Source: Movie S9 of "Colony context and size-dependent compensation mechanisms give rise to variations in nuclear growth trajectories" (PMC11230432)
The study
The authors film colonies of human induced pluripotent stem cells (WTC-11 line) in 3D for about two days, segment and track the nuclei, and measure how nuclear size and shape vary over time and space.

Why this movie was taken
It is one of a set of movies of the same untreated colony (the "Medium" colony), each coloured by a different nuclear shape feature. Cells express endogenously tagged mEGFP-lamin B1, imaged by spinning-disk confocal (20x/0.8 NA) every 5 min from day 3 after plating, without medium change. The single panel shows not raw fluorescence but maximum projections of computed 3D nuclear segmentations. Colour reports aspect ratio in the colony plane (longest axis divided by the perpendicular in-plane axis): cyan low, magenta high. The printed colour limits (1.5 and 11 µm) look partly mistaken. Grey is not explained; it may mark objects excluded from analysis, such as those touching the image edge. Because these are projections, apparent size and shape can mislead; colour is the better guide. Clock in hours and minutes, 00:00 to 47:20; scale bar 100 µm.

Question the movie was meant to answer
How does the in-plane aspect ratio of individual nuclei vary over time and across the colony, and on what timescale?

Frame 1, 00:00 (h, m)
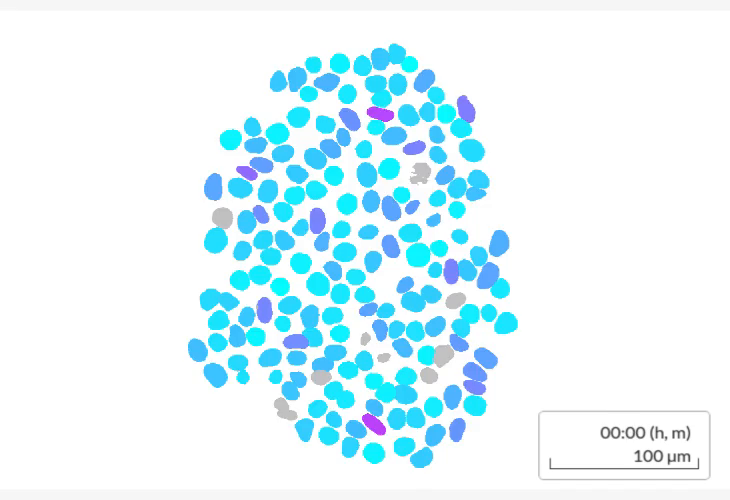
Human induced pluripotent stem cells grow as an epithelial colony, joined by cell-cell junctions and anchored to the matrix below. In each cell, lamin B1 lines the inner nuclear membrane, so the tag outlines the nucleus through interphase and loses that outline when the envelope breaks down at mitosis. The lamina and chromatin resist deformation, while the cytoskeleton and crowding neighbours push and pull on the nucleus. In-plane aspect ratio therefore reports the balance of these forces, and tracking it will show whether elongation is a lasting trait of a cell or a passing response to its surroundings.

At the start, the colony holds about 180 nuclei across about 220 by 285 µm, and most are close to round in the plane (median aspect ratio about 1.2). The few strongly elongated nuclei are scattered singly, often beside round neighbours, which suggests local causes such as squeezing rather than a colony-wide pull. Several moderately elongated nuclei sit along one stretch of the rim, but other edge nuclei are round. Some nucleus-free gaps hold mitotic cells: lamin B1 fluorescence of the same colony shows diffuse haloes around dark centres there, as expected when lamin disperses around condensed chromosomes. One ragged, unmeasured nucleus has a bright, crumpled lamina and is probably entering mitosis; two small unmeasured bodies close together are probably daughters reforming their envelopes.

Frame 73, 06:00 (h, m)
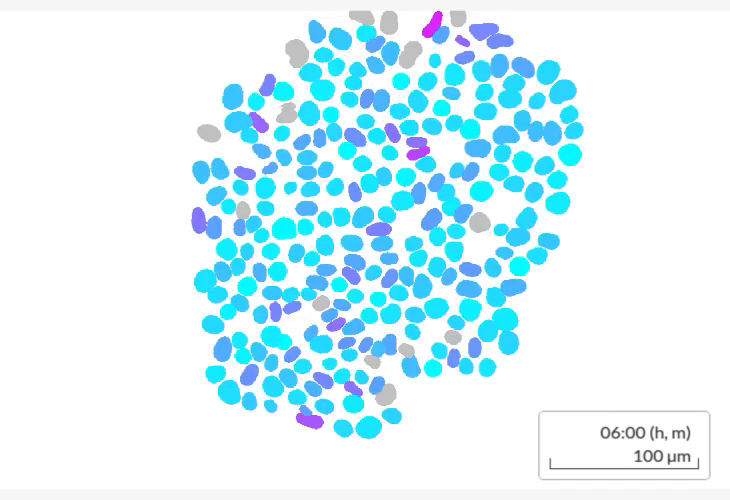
A burst of cell divisions drives this interval, while strong nuclear elongation proves brief. Between 03:00 and 06:00 about a fifth of the nuclei vanish and are replaced by pairs of small ones, twice the share of the preceding three hours, and lamin B1 fluorescence at 05:00 shows several mitotic haloes at once. The count rises from about 180 to 250, mostly after 04:00, while median projected area falls from about 145 to 115 µm². The cells therefore seem partly synchronised. The sheet widens from roughly 220 to 265 µm, and its rim meets the field boundary, where cut-off nuclei go unmeasured.

The most elongated nuclei at the start relax: one eases within about 30 minutes, another over one to two hours. A close, parallel interior pair at 06:00 looks like newborn sisters, but both nuclei are small ones formed about an hour earlier, and both were much less elongated 15 minutes before. Fresh squeezing in the crowded sheet therefore fits better than an inherited plate shape.

Moderate elongation rises with the burst, from about 8 to 14% of nuclei. It is nearly as common in the upper half as in the lower, where nuclei are slightly smaller, and small nuclei there are no more elongated than larger ones. Mutual pushing is thus a likelier cause than recent birth. Most nuclei colony-wide remain near round.

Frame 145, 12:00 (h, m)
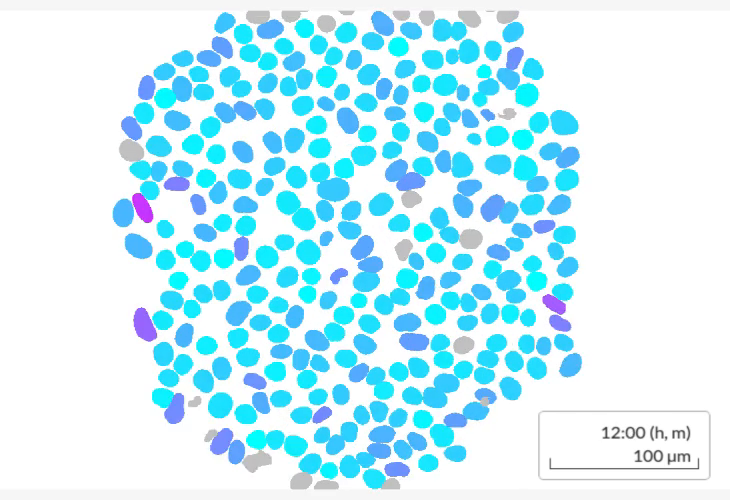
The colony keeps spreading, and its nuclei regrow after the division burst and become rounder overall. The sheet widens from about 265 to 315 µm, mainly by advancing along one flank, and its lower rim also reaches the field boundary. The count rises only from about 250 to 290, mostly early, as probable divisions slow to roughly a third of their peak rate. Median projected area recovers from about 115 to 140 µm², so spreading and nuclear growth now dominate.

Moderate elongation falls from about 14 to 8% of nuclei by 07:30, in both halves of the colony, and then stays low. The earlier rise was therefore a passing effect of the burst, through crowding or pushing by dividing cells, which remain unseparated. Close, parallel interior pairs, including the one at 06:00, have no equally elongated counterparts an hour later, so such squeezing is short-lived.

The advancing rim qualifies the idea that strong elongation is always brief. From about 09:00, one or two elongated nuclei lie there roughly along the edge in each hourly view. At least one is the same full-sized nucleus from 11:00 to 12:00, perhaps held by tension along the free border; another stretched only within that hour. Many rim nuclei remain round, so edge position alone is not sufficient.

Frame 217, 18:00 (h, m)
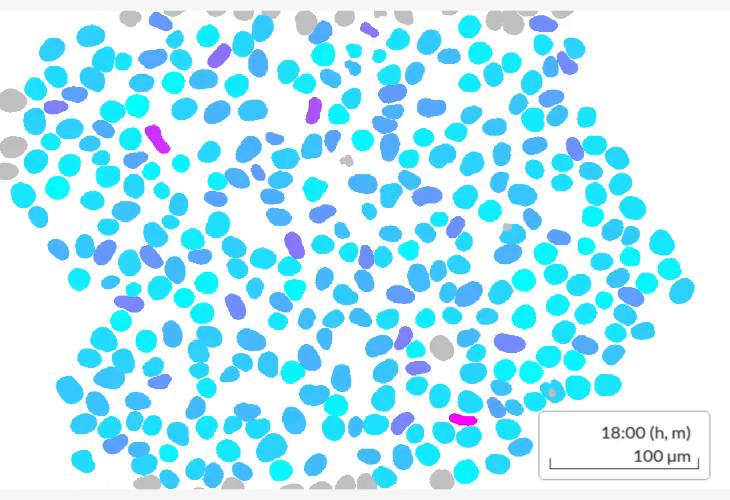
The colony spreads faster than before while its nuclei stay mostly near round. The sheet widens from about 315 to at least 465 µm, now advancing along both flanks, and one lobe reaches the lateral field boundary. The nuclear count barely changes until 15:00 and grows by only about a tenth over the six hours, while nuclei spread apart and median projected area rises from about 140 to 170 µm². Cells are therefore probably flattening and migrating outward faster than division fills the area. Because no common stretch appears, the spreading forces may be shared in many directions within each cell.

One rim nucleus, already elongated at 11:00, peaks near 12:30 and rounds between 13:00 and 13:30, so its stretch lasts over two hours before letting go; it is moderately elongated again at 15:00. Others appear only singly, and most rim nuclei are near round, so tension along the border probably acts on individual cells for an hour or two.

The most elongated nuclei are now scattered, thin bars inside the sheet. Two adjoining nuclei stretched at 13:00 are near round by 14:00; both are full-sized and already hours old, so this pair is not newborn sisters, and squeezing by neighbours fits better. Several later bars stand alone. Most are too large to be newborn, so local forces are the likelier general cause, with dying cells or tilt still possible.

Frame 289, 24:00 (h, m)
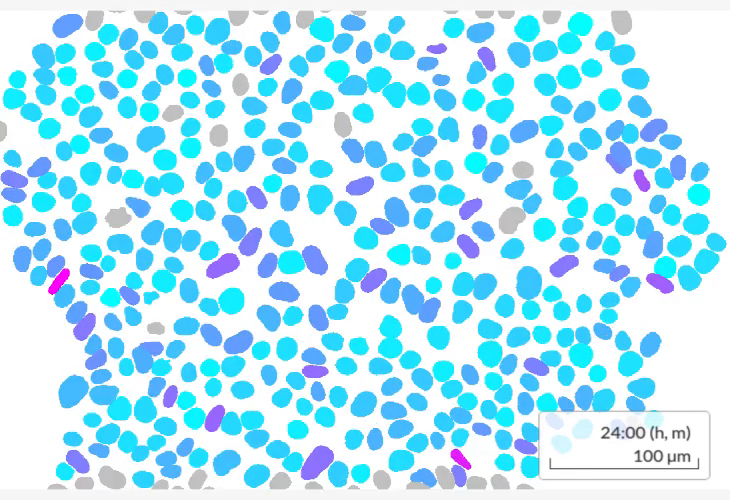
A second burst of divisions fills the colony faster than it spreads. About 15% of nuclei complete a probable division between 18:00 and 21:00, well above the preceding hours and about 15 hours after the first burst, so the cells still seem partly synchronised. The count rises from about 320 to nearly 400 by 22:00, nuclei crowd closer, and median projected area falls from about 170 to 140 µm², while the visible lateral flank advances only about 20 µm. Growth beyond the field is hidden.

Most nuclei remain near round; moderate elongation is only slightly commoner, about 12 to 14% against 10%, in the interior and along one concave stretch of rim. Several of these nuclei are large, so they are not newborn; crowding or uneven pulling by neighbours could deform them. The thinnest bars still turn over: the strong bars at 18:00 ease within about half an hour. At about 23:00, three nuclei stacked at the rim are stretched in parallel. Two are full-sized, and the third was much rounder after its birth, so they are not newborn sisters; side-by-side squeezing that begins to ease within 15 minutes fits better. They point across the border, which argues against tension along it.

More interior nuclei go unmeasured, so exclusion is not only an edge matter. Ragged ones may be mitotic or dying; smooth, whole ones may reflect failed tracking.

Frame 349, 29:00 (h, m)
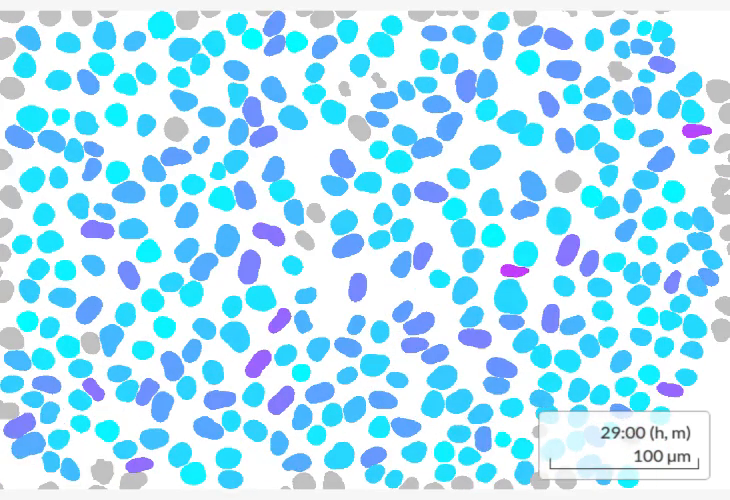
The colony spreads again, chiefly by filling its indentations. The concave flank from 24:00 moves out at least 40 µm and reaches the field boundary, and the notch on the opposite flank also closes. Although cells now cover almost the whole field, the count within it falls from nearly 400 to about 330, and median projected area rises from about 145 to 180 µm². Cells are therefore probably flattening and migrating outward, some beyond the field, faster than division replaces them.

Where the first flank was concave, three strongly elongated nuclei lie side by side at 24:50; by 25:40 only moderately elongated ones remain there. Two have full-sized volumes and none is newborn, so they are not sisters; squeezing or pulling at the closing indentation, relieved within an hour, fits better. The thinnest of them was already a bar at 24:00.

By 29:00 moderate elongation is widespread in the loosened interior, rising from about 12 to 18% of nuclei and pointing in many directions, while the densely packed lateral rim stays mostly round. This weakens the earlier suggestion that crowding elongates nuclei; uneven pulling by neighbours fits better. The few strongest bars remain scattered. Ragged, unmeasured nuclei come and go within about an hour, consistent with mitotic envelope breakdown, though death or segmentation failure remains possible.

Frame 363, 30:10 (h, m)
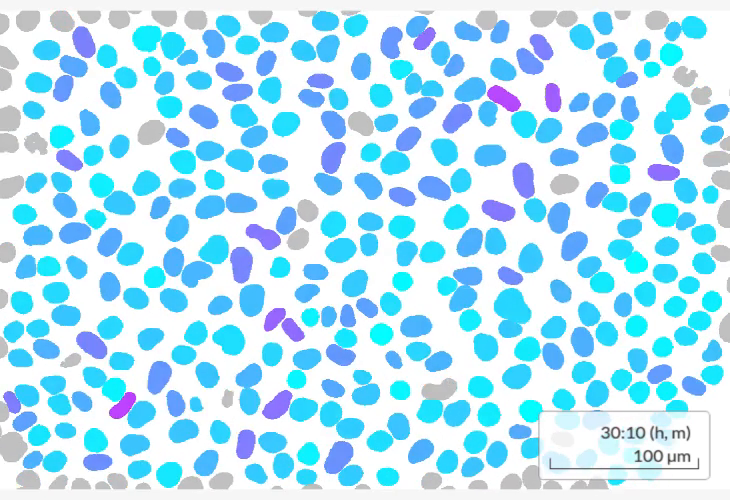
Closer sampling in time shows the nuclei changing shape on at least two timescales. Some elongation is fleeting: a thin nucleus at the lateral rim falls from strong to modest elongation between 29:00 and 29:25, with no division visible just before. A thin nucleus wedged beside an unusually large one relaxes by 29:10, is strongly elongated again at 29:35, then eases to moderate by 30:10. A newborn should not rebound, so shifting pressure from neighbours, or tilt out of the plane, is likelier. This weakens my habit of reading a lost bar as a maturing daughter.

Other nuclei stay deformed: two full-sized neighbours near the centre remain elongated for all 70 minutes, so local forces there probably persist. Another full-sized nucleus appears to lengthen steadily from about 29:35 to 30:10, consistent with pulling or squeezing. Colony-wide, most nuclei remain near round and elongation has no common direction.

Several cells meanwhile complete probable divisions. In the lower centre, one ragged, unmeasured nucleus at 29:25 is gone by 29:35, as expected at envelope breakdown; two small bodies lie there by 30:00 and are compact, measured nuclei by 30:10. Ragged nuclei can therefore be mitotic, and their daughters need not be bars.

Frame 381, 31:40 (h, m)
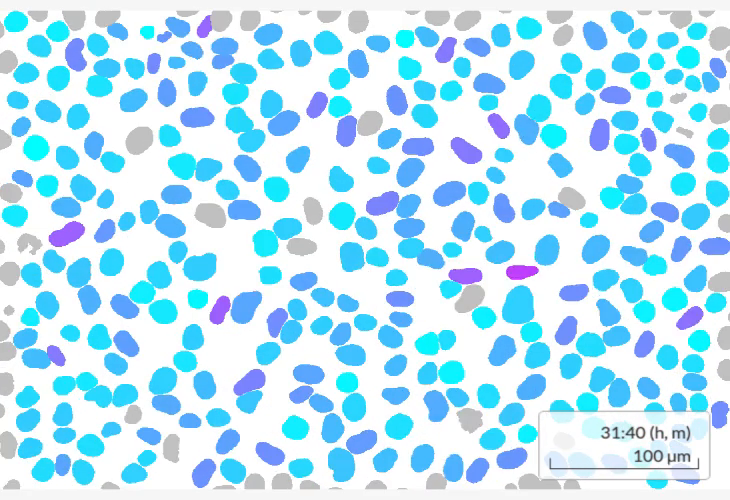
Some cells now complete probable divisions, giving better evidence that ragged, unmeasured nuclei can be mitotic. In the right half of the colony, one indented nucleus turns ragged and unmeasured by 30:40 and is lost from view by 30:55; two small nuclei occupy that spot by 31:25. Nearby, another goes from ragged to missing to a small pair between 30:55 and 31:25. This fits lamina disassembly followed by envelope reformation in daughters. All four are only round to moderately elongated at 31:40, so any bar-like newborn stage is probably short, and a lasting bar is weak evidence of a newborn.

The nucleus beside the very large one rounds by 30:40, then elongates progressively to a strong bar by 31:25 and stays so. This second swing strengthens the case for shifting neighbour pressure, with tilt still possible. Lower down, one full-sized nucleus stays elongated for an hour while its equally stretched neighbour eases by 31:10, so the deforming forces are local.

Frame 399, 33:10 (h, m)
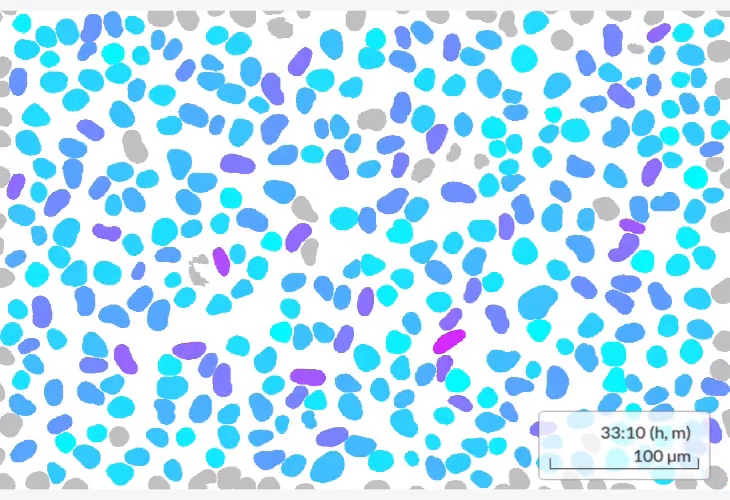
Full-sized nuclei swing into and out of elongation within tens of minutes, so much of the stretching is reversible. Beside the very large nucleus, the bar that lasted to 31:40 is near round by 31:55. In the right half, another full-sized nucleus becomes strongly elongated by 32:25, eases by 32:55, then is bent and moderately elongated at 33:10, touching a small neighbour that has itself flattened. Contact pressure fits, though tilt remains possible.

Division continues and again yields fairly round daughters. Nearby, one nucleus shrinks to a fragment at 32:10 and is missing at 32:25; two small unmeasured bodies sit there at 32:40, and two small, near-round to moderate nuclei by 32:55, as expected if the envelope disassembles and reforms.

Near the left side, a small bar thins into a curved sliver by 32:25. Lamin B1 fluorescence of the same cells shows a mitotic halo pressed against its side at 32:10, so the dividing cell is probably squeezing it. By about 32:40 three small nuclei occupy the spot, probably two daughters and the relaxed sliver, which argues against death. Elsewhere, most nuclei stay near round, with no shared direction.

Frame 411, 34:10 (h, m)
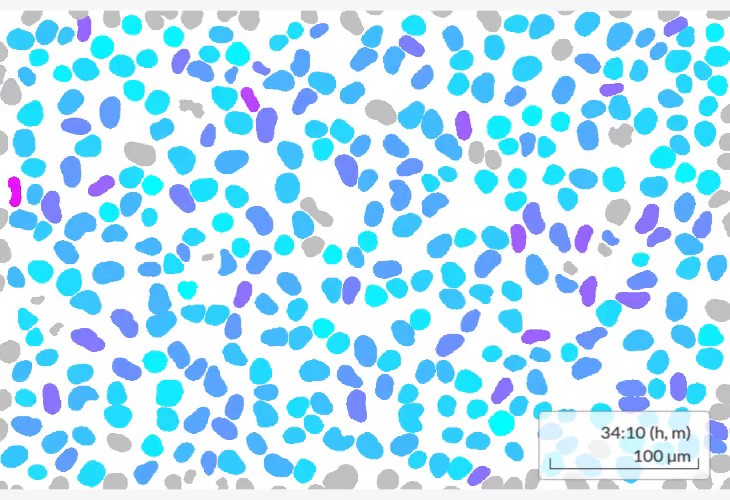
Several cells in the right half probably enter or complete mitosis, including the one with the very large nucleus. That nucleus stays smooth until 33:40, is ragged and unmeasured at 33:50, and is gone by 34:00, consistent with envelope breakdown. Its size suggests extra DNA, but no daughters can be assigned to it yet.

The bent nucleus from 33:10 is ragged by 33:20 and gone by 33:30, so approaching mitosis may explain its odd shape better than the contact pressure I suggested. Its small neighbour becomes a strong bar at 33:20 and is near round by 33:40, perhaps briefly squeezed as the mitotic cell rounded. Small bodies fill this gap by 34:10, probably newborn nuclei.

Beside the very large nucleus, a near-round neighbour stretches strongly by 33:40 and remains elongated after the giant's outline disappears. Its elongation therefore does not depend on an intact giant nucleus, though the rounded cell may still press on it. Most nuclei elsewhere stay near round.

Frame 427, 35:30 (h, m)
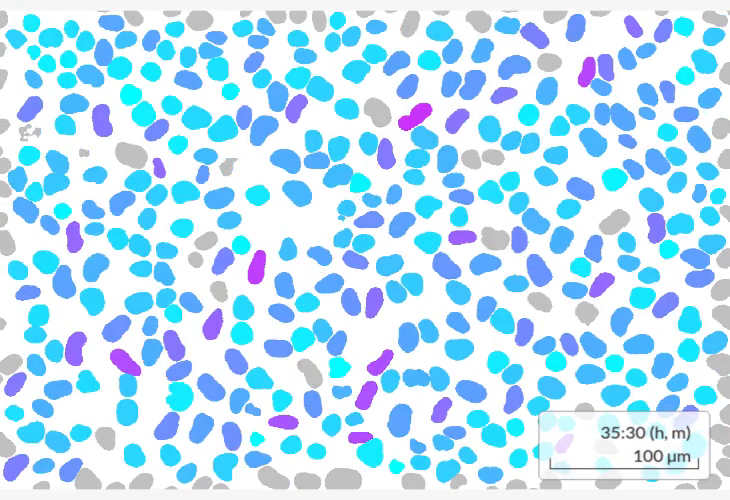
Neighbours' divisions probably deform nearby nuclei briefly. In the right half, a ragged nucleus has vanished by 34:25, as expected if its envelope breaks down at mitosis. The full-sized nucleus next to it, only modestly elongated until then, is a strong bar by 34:35 and has eased by 35:05. Squeezing by the rounded mitotic cell would fit, though tilt remains possible.

The very large cell also completes its division. Lamin B1 fluorescence shows a broad mitotic halo where its nucleus was until about 35:00, and two small unmeasured bodies stand there by 35:15, probably its daughters. Its mitosis takes about 85 minutes, roughly twice the usual interval before daughters reappear in this colony; extra chromosomes may have delayed it. The bent nucleus's gap now holds two pairs of small, mostly near-round nuclei, so daughters again look compact rather than bar-like.

Elongation lasts for different times in different cells. One bar in the right half rounds between 34:25 and 34:50, whereas another, beside a smooth unmeasured nucleus in the upper colony, stays strong from 34:50 to 35:30. That smooth nucleus and several others remain whole throughout, so their exclusion is unlikely to reflect mitosis. Most nuclei remain near round, without common alignment.

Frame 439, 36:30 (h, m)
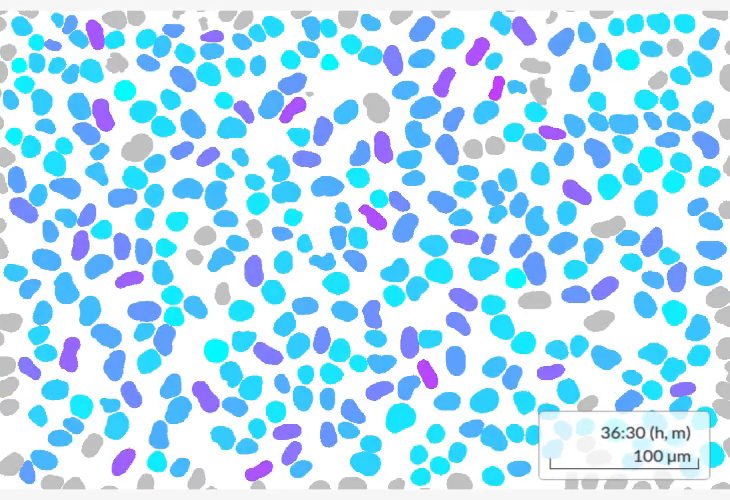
Division again accompanies brief stretching of the surrounding nuclei, this time on both sides of a probable mitotic cell. In the right half, an unmeasured nucleus vanishes by 35:40, and the two full-sized nuclei flanking it become strong bars. Two small bodies lie in the gap by 36:10, probably daughters reforming their envelopes. One flanking nucleus eases by 36:00, whereas the other peaks again at 36:00-36:20 and eases by 36:30. Mitotic rounding could squeeze both, but the second was already elongated, so other forces or tilt may contribute.

Three more nuclei in the lower right turn ragged and disappear between 36:10 and 36:30. One was smooth and unmeasured at 36:00, so that appearance can also precede probable envelope breakdown.

Stretching also reverses without an obvious division: a central bar peaks at 35:50 and is milder by 36:00. In the upper right, a small strong bar near a compact small nucleus at 36:30, among fragments ten minutes earlier, may be a newborn, so not all daughters need start round.

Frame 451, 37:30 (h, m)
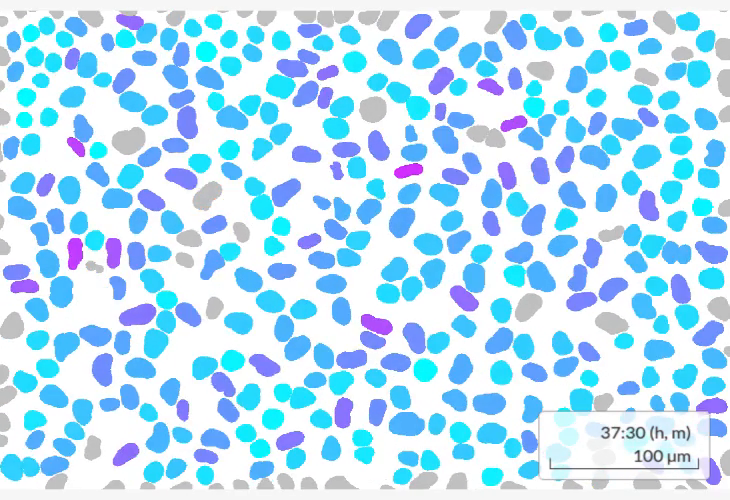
Probable mitotic cells again squeeze the nuclei beside them, and here the squeeze lasts about as long as the division. In the left half, a full-sized nucleus turns ragged and unmeasured by 36:50 and vanishes by 37:00, as expected when the envelope breaks down. Its neighbour on one side becomes a strong bar by 36:50 and stays elongated; the one opposite is strong by 37:30. Two small, unmeasured bodies then lie between them, probably daughters reforming envelopes.

Division does not stretch every neighbour. Another nucleus just below turns ragged at 37:00 and is gone by 37:10, yet a long, waisted nucleus near it relaxes to near round by 37:30. Forces from its other neighbours may dominate.

Newborn nuclei may also be briefly elongated. Lower still, a ragged nucleus disappears after 36:40; two small nuclei occupy that area by 37:20, one a strong bar that eases within ten minutes. Most nuclei elsewhere remain near round, without a shared direction.

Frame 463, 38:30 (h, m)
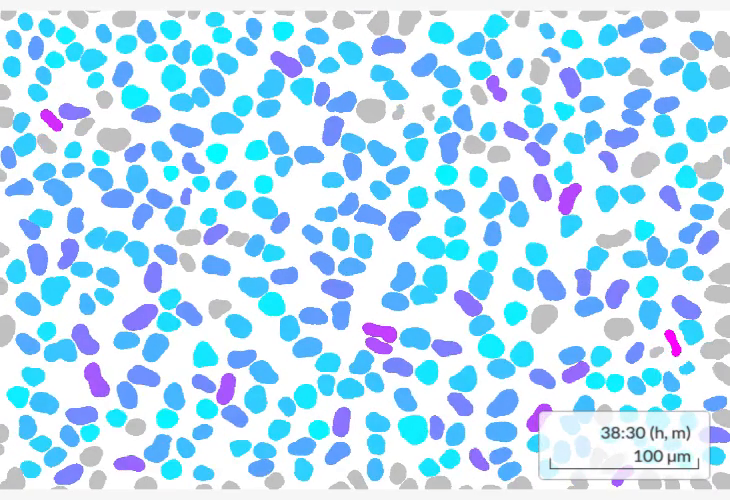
Stretching beside probable divisions fades once the division is over, while other nuclei stay deformed without one. In the left half, the bars flanking the probable newborn pair ease one after the other, by about 37:40 and 38:00, as expected if mitotic squeezing is released.

The sequence repeats near the right side. A curved nucleus becomes unmeasured at 38:00 and vanishes by 38:10, fitting envelope breakdown. Its modestly elongated neighbour is a strong bar at 38:10-38:20 and eases by 38:30, although no daughters can yet be assigned. Farther inward, another nucleus turns ragged at 38:00 and disappears; a nucleus bordering that gap is strongly stretched only by 38:30, so coupling there is less certain.

Just below the colony centre, one bar stays strong all hour, and its already present neighbour stretches to match by 38:20. Close, parallel pairs are therefore weaker evidence of newborn sisters than I first suggested; mutual pressing can probably produce them. Most nuclei remain near round and unaligned.

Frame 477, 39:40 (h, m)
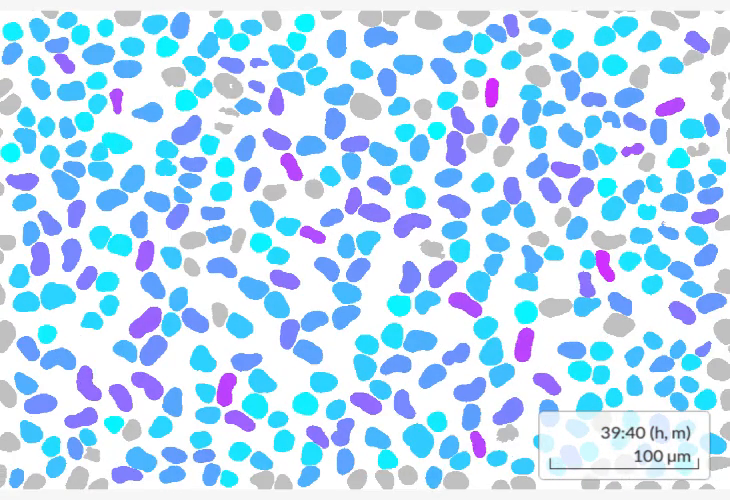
Nuclear stretching in the right half again rises and falls around a probable division. Near where a ragged nucleus vanished at 38:00, small bodies appear by 38:40 and small, fairly round nuclei occupy the gap by 38:55, probably daughters. The full-sized nucleus bordering it is most elongated at 38:40 and moderate by 39:15, strengthening the coupling I called less certain. Its late peak suggests that the dividing cell pushes as it lengthens and its daughters respread, not only while rounding.

The parallel pair below the centre also separates in behaviour: its strong stretching eases within about 25 minutes, so mutual pressing there was temporary.

Other nuclei deform more slowly. Two full-sized nuclei in the right half lengthen in steps over 30-40 minutes into strong bars by 39:40, and one in the lower left remains elongated throughout, although its degree varies. Sustained pulling or squeezing could explain these.

The whole population has shifted too: about a third of nuclei are now at least moderately elongated, against roughly a tenth at the start, and strong bars are several times commoner. Nuclei in the height map of the same colony have become much flatter meanwhile, so thinner, more spread cells may be easier to stretch in the plane. Stretched nuclei still point in many directions, favouring local forces.

